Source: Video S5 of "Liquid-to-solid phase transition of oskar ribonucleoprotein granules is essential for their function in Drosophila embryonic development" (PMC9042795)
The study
Oskar mRNA is carried along microtubules in RNA-protein granules to the posterior pole of the oocyte. The authors ask what material state these granules have and whether it matters for oskar localization, translation and embryonic development.

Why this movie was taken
To try to change the granules' material properties, the low-complexity (LC) domain of human FUS was tethered to oskar mRNA through the MCP-MS2 system (MCP-EGFP-FUS LC binding oskar6xMS2 RNA). Ovaries were dissected and treated ex vivo with colchicine (100 µg/ml) to depolymerize microtubules; live imaging began after 90 min of treatment, with the drug still in the medium. Green is EGFP, marking the FUS LC-tethered oskar granules in the oocyte. Single panel; the printed clock (min:sec) runs from 00:00 to 23:14, about 10 s per frame if evenly spaced. Scale bar 5 µm. A white arrowhead is drawn on the movie; its target is not explained. The exact egg chamber stage is not stated.

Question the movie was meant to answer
How do FUS LC-tethered oskar granules behave over time when microtubules are depolymerized, including their shape, size and what happens when they touch?

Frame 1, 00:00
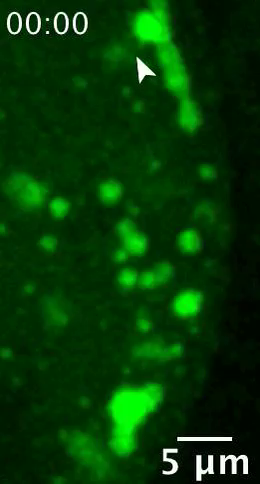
The oocyte packs oskar mRNA with proteins such as Bruno into granules, and kinesin-1 normally carries them along a weakly polarized microtubule network to the posterior pole, where Oskar protein is made and organizes germ plasm. Other work describes native oskar granules as mostly submicron and solid-like. Here MCP-EGFP clamps the FUS LC domain, a weakly self-associating and often liquid-like sequence, onto the MS2-tagged RNA, and colchicine has been removing microtubules for 90 minutes. Without tracks, motor transport should be largely lost, so contact, merging and rounding should depend mainly on the granules' own cohesion, plus cytoplasmic flow and any remaining actin-based forces.

The RNA is already gathered into bodies far larger than typical native granules: many are roughly 2 µm across and nearly round, as expected if surface tension shapes them. Others touch in short chains with visible necks, and one large lobed mass and a beaded strand along the oocyte edge, probably at the cortex, are not round. These could be fusions caught midway, or stiff assemblies stuck together; one frame cannot distinguish them. The faint cytoplasmic haze probably includes unbound MCP-EGFP-FUS LC and small granules. Whether necks widen and pairs round up will be the test.

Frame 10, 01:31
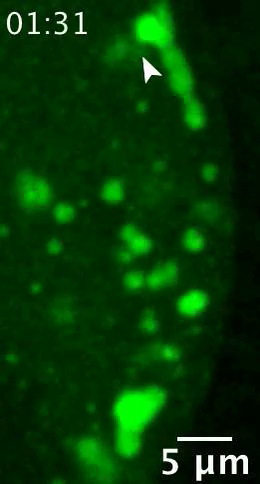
Without microtubule tracks, the oskar granules go almost nowhere: over 91 s neighbours keep nearly the same spacing and shift together by about half a micron or less, which suggests slow drift of the cytoplasm or the whole egg chamber. No granule makes a fast, directed run, consistent with lost kinesin transport, though at about 10 s per frame brief runs could be missed.

Shape is where cohesion might show. Along the oocyte edge, the strand's middle beads blend into a smoother segment, while the neck to its end bead persists. This may be early relaxation, with FUS LC contacts letting material rearrange. In the interior, the touching pair and the large lobed mass keep their lobes, so any flow there is slow, as in a viscous or gel-like condensate. The faint rod above that mass now appears as a compact body with a dim tail; retraction is possible, but so is a change of focal plane. No complete fusion is yet clear.

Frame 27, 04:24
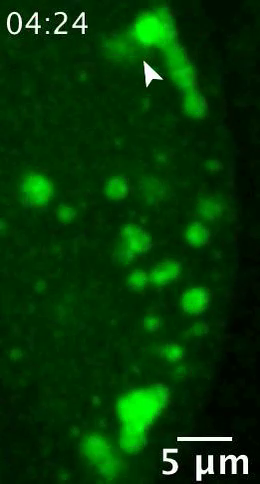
The granules are slowly relaxing where they already touch, with no run suggesting transport. Over nearly 3 minutes the oval granule below the touching pair becomes almost round, and the mottled body deep in the cytoplasm becomes smoother and rounder. The large lobed mass shortens from about 6.9 to 6.5 µm as its clefts grow shallower. The short two-lobed rod keeps an elongated outline, but its halves look more continuous. The strand along the oocyte edge draws its end bead gradually toward the bright body, shortening by roughly 1 µm, more than the local drift explains. Surface tension opposed by high viscosity could do all this, though focal shifts or cortical actin contraction could contribute.

Cohesion has limits. The single granule beside the rod stays distinct, the large mass is still far from round, and the strand keeps the neck to its end bead. The strand's middle is again uneven, so the smoothing I noted at 01:31 was not lasting evidence of relaxation. FUS LC probably permits rearrangement over minutes, but contact alone does not bring rapid fusion.

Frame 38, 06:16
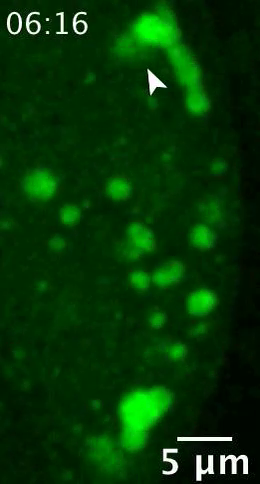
The FUS LC-tethered oskar granules still behave as cohesive but sluggish bodies, and the clearest change is at the oocyte edge. There the bright body broadens into the adjoining top of the strand, and the dark gap between it and the dim body beside the arrowhead closes, a little more than the shared drift explains. This is probably early coalescence, with FUS LC contacts rearranging over minutes, although a tilt in the focal plane could also narrow the gap.

Other joined material relaxes by small steps: the large mass shortens from about 6.5 to 6.2 µm, and the neck before the strand's end bead widens from about 1.1 to 1.3 µm. Separate granules do not merge. The rod looks slightly plumper but no shorter, and its neighbouring granule stays apart. The granule I called almost round at 04:24 is slightly oval again, so that rounding is weak evidence of relaxation.

The dimming body beside the large mass and a granule appearing deeper in the cytoplasm probably reflect movement through the focal plane, not dissolution or new assembly. No granule shows a directed run.

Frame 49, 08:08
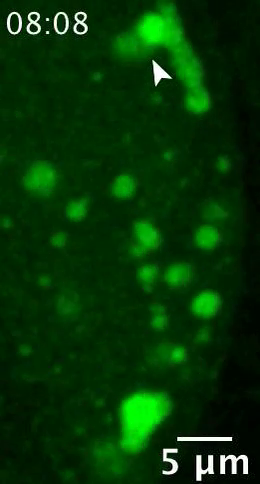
The granules now show their clearest relaxation so far, consistent with slow, viscous flow. The rod deep to the oocyte edge shortens from about 3 to 2.5 µm and thickens toward an oval, unevenly between frames but most clearly by 08:08. Surface tension is the likely driver, with weak FUS LC contacts letting its two halves rearrange; rotation out of the focal plane could exaggerate the effect. The large mass becomes a smoother wedge as its clefts fill, though saturated signal may hide a remaining boundary.

A tiny granule deeper in the cytoplasm, separate at 06:16, now sits against a larger neighbour as a small bump. With interior granules drifting together only about half a micron, local diffusion or flow probably brought them into contact, without directed transport.

At the oocyte edge, the dim body appears joined to the bright one, where the arrowhead now points, but they remain distinguishable. The bright body looks compact again, so its broadening at 06:16 was not reliable evidence of coalescence. The strand persists.

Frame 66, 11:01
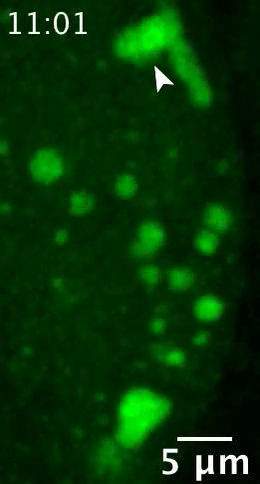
The oskar granules now give the strongest sign yet of coalescence. Beside the arrowhead, the dim and bright bodies at the oocyte edge become one continuous elongated mass by about 10:30. The dim half brightens mainly between 09:30 and 10:00, yet at 11:01 it is still only about two-thirds as bright as its partner. FUS LC contacts probably break and re-form, letting material flow or mix across the junction, although the dim body rising into focus could add to this. The product, nearly twice as long as wide, has not rounded.

The interior touching pair has also blended into one compact body, about 2.3 by 1.9 µm against 2.8 by 1.4 µm at the start, with a dim third partner still at its side. That is a probable second fusion, though rotation could exaggerate it.

The body deep in the cytoplasm bulges sideways until about 09:30, then becomes round within roughly a minute. It may have absorbed a small partner, or simply turned. The neck before the strand's end bead is shallow but still there.

Near the edge, a dim granule brightens, probably entering focus, and touches its neighbour, yet both remain distinct. The rod lengthens again near 09:09 before returning to a compact oval, so its shortening at 08:08 was weaker evidence of flow than I suggested.

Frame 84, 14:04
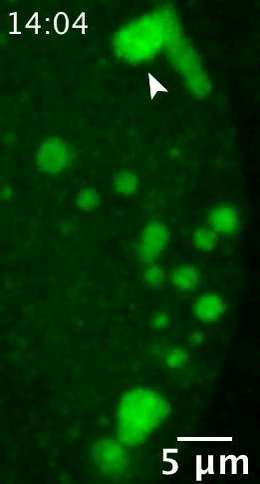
The oskar granules are now rounding after contact, which strengthens the case for coalescence at the oocyte edge. The merged mass beside the arrowhead loses its lobed outline by about 11:32, then thickens gradually into a compact oval. Its two halves, unequal at 11:01, reach the same brightness by 14:04, with no visible internal boundary. This is what surface tension working against high viscosity would produce: FUS LC contacts exchange partners, so RNA-protein material can flow and mix, but over minutes. Purified FUS droplets fuse in about 20 to 40 seconds [PMC4660210]. The adjoining strand shortens by nearly 1 µm and has mostly lost its beads, perhaps draining into its neighbour, though cortical pulling or tilt could also shorten it.

Contact still does not guarantee fusion. The touching pair near the edge pivots and its junction thins. The blended interior body keeps its third partner as a dim lobe, so it stays elongated. The dim body beside the large mass sharpens into a sphere about 3 µm wide, supporting my focal-plane explanation at 06:16. It abuts the mass, but a distinct neck remains.

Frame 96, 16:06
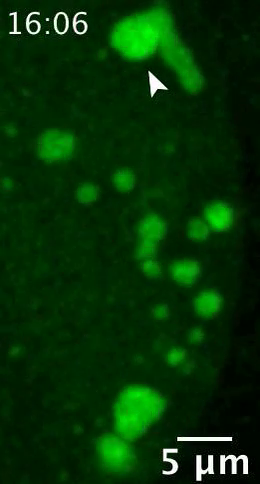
The coalesced oskar mass beside the arrowhead keeps relaxing: its length-to-width ratio falls from about 1.6 to 1.4 over these two minutes, as surface tension would produce in a very viscous body whose FUS LC contacts can rearrange. The attached strand also keeps shortening. Its free part, from tip to the notch beside the mass, falls from about 5.9 to 5.1 µm. Slow drainage into the rounder neighbour would explain both changes, though tilt or cortical pulling could contribute to the strand's.

Elsewhere, touching granules still resist fusion. The interior granule's lower lobe brightens, probably rising into focus; the two lobes look almost continuous at 15:05, then show their waist and sit against a small granule as a three-body chain. The pair near the edge pivots without merging, and the sphere swings about half a micron closer to the large mass but keeps its neck.

The deep body gradually widens sideways again, so its sudden rounding after 09:30 was more likely rotation or a focal shift than absorption of a partner.

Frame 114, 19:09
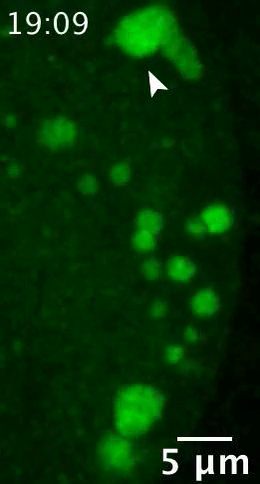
The strand at the oocyte edge continues to be drawn into the coalesced oskar mass beside the arrowhead. Its free tip retreats gradually by about 1 µm while nearby granules at the edge hardly move, and the mass broadens into the strand's base, partly filling the notch between them. The mass itself rounds further, its length-to-width ratio falling from about 1.4 to 1.3. Surface tension pulling FUS LC-linked material into the rounder body would explain this, with high viscosity setting the pace of minutes; cortical contraction or tilting could contribute.

The interior chain points the other way. Its small end granule separates by about half a micron, so that contact was weak or only an overlap in projection. The two-lobed granule looks smoother at times but ends with a clear waist, so it still has not fused. The large mass becomes slightly blunter, yet its neck with the sphere persists. The small granule beside the bright cortical one dims, then brightens against it, probably through focus.

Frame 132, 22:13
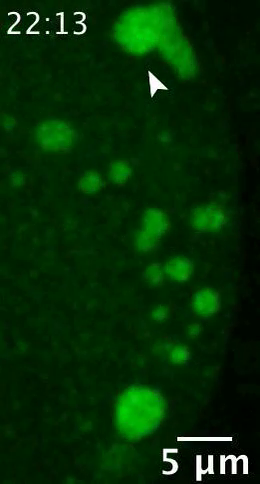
The oskar granules still rearrange slowly, but fusion remains selective and often incomplete. The two-lobed interior granule loses the sharp boundary between its halves by about 19:40, and from then on they look continuous, as if FUS LC contacts now bridge the junction. It keeps a shallow waist and does not shorten, so surface tension has not overcome the resistance inside it. At the cortex, the two unequal granules become similar in brightness and their centres close by about half a micron. That could be early coalescence, but the brighter one also blurs, so part of it is probably a focal shift, and a faint seam remains. The small granule that left the interior chain drifts against the now round former rod, again with a visible seam.

The large mass rounds as its pointed neck recedes, reaching about 5.0 by 4.3 µm. Its sphere fades gradually without moving inward, so it has probably left the focal plane rather than been absorbed.

Beside the arrowhead, the strand's tip retreats only slightly, but its middle thickens from about 2.1 to 2.4 µm, so the strand becomes a short, broad stub. That is compatible with continued slow inflow; tilting could add to it.

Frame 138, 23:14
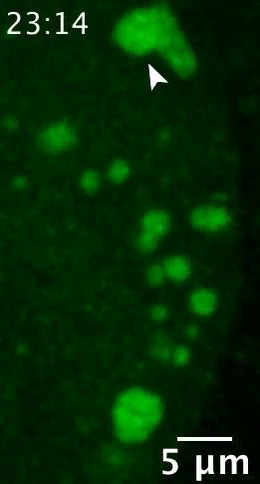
The oskar granules end the movie still cohesive and slow to relax, and the cortical pair comes closest to merging. Its seam remains visible until about 22:43, then fades, leaving one nearly continuous oval by 23:14. FUS LC contacts probably now bridge the junction, which strengthens the early coalescence I suggested at 22:13. But the oval is not shorter, so surface tension has not yet rounded it, and a focal shift could also hide the seam.

The two-lobed interior granule shows its waist clearly again, so its apparent continuity at 22:13 was not lasting fusion. The small granule against the former rod keeps its seam. The strand beside the arrowhead barely changes, and the large mass stays broadly round. The deep body dims, while a faint one emerges beside a small granule near the edge, both probably through focus.

Over 23 minutes no granule made a directed run, consistent with lost microtubule transport. The arrowhead bodies coalesced, the lobed mass and rod rounded, the strand shortened to about half its length, and the first interior pair probably fused. Other contacts stalled or remain uncertain. Together these suggest very viscous, liquid-like condensates, some perhaps partly gel-like.

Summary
Kinesin-1 normally carries oskar granules along microtubules. Here colchicine should have removed those tracks, while FUS LC, tethered to the RNA, adds weak contacts between granules. Motion should then depend mainly on cohesion, cytoplasmic flow and actin. No granule made a directed run in 23 minutes, as expected from earlier work in which microtubule loss abolished almost all fast oskar movement [PMC2585615].

At 00:00 oskar formed micrometre-sized bodies, some round and others lobed, chained or stretched along the cortex. At the arrowhead, two bodies joined by about 10:30, equalised in brightness by 14:04 and grew rounder from then on, the length-to-width ratio falling from about 1.8 to 1.25 by 20:00. The large lobed mass rounded almost continuously, from about 7.2 by 3.8 µm to 5.0 by 4.3 µm. The rod became a nearly round granule by 19:09, and the first interior touching pair blended into one compact body by about 11:01. The strand shortened steadily from roughly 10 to 5.5 µm, measured from the bright body's centre, while its necks filled and its base broadened. This favours slow drainage, although tilt remains possible.

Other contacts stalled. The blended interior body and its third partner kept a waist, and the small granule against the former rod kept its seam. The pair near the cortex pivoted for over ten minutes and became nearly continuous only by 23:14.

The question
The movie largely answers it. With microtubules depolymerized, FUS LC-tethered granules stay cohesive and largely local, and they coalesce and round over minutes, as very viscous, liquid-like bodies would. The best evidence is the arrowhead fusion (08:08 to 20:00) and the steady rounding of the large mass (00:00 to 23:14), whose excess length decays over roughly 15 minutes; purified FUS droplets fuse in about 20 to 40 seconds [PMC4660210]. Size grows by joining, but a single plane cannot show whether volume was conserved, because signal around the arrowhead also rose as material entered focus. Contact often fails to produce fusion within the movie, and some contacts may only be overlaps in depth.

This movie has no control. In the study's movie of oskar granules tagged with EGFP through MCP-MS2, a touching pair stays as two spots for two minutes without closing. That fits a role for FUS LC, but those granules are smaller, were followed for less time and had no stated colchicine treatment. So the behaviour cannot be assigned firmly to FUS LC or to microtubule loss.

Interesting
1. Fusion is selective. Granules may differ in RNA content, age or surface composition, some being more gel-like. Confidence is moderate, because focus and overlap confuse several pairs. Fast 3D imaging, with photobleaching of half a granule in fusing and stalled pairs, would test this.

2. Residual motion varies with depth. The deep body moves about 5 µm over the movie, but a granule near the cortex only about 1.5 µm, and two interior granules close from about 5 to 3 µm apart. Slow cytoplasmic flow or egg chamber rotation could bring granules together. I am fairly sure of the displacement, not of its cause. Tracking yolk or inert beads, with and without actin inhibition, would separate these.

3. The cortical strand shortens steadily, by about 0.2 µm per minute, yet is still a stub when its neighbour is nearly round. Viscosity alone might explain this, or cortical anchoring or an internal RNA network might slow it. This is speculative, since tilt could mimic part of the change. Imaging actin, severing the strand by laser, or acute actin depolymerization would test anchoring; photobleaching would test internal mobility.

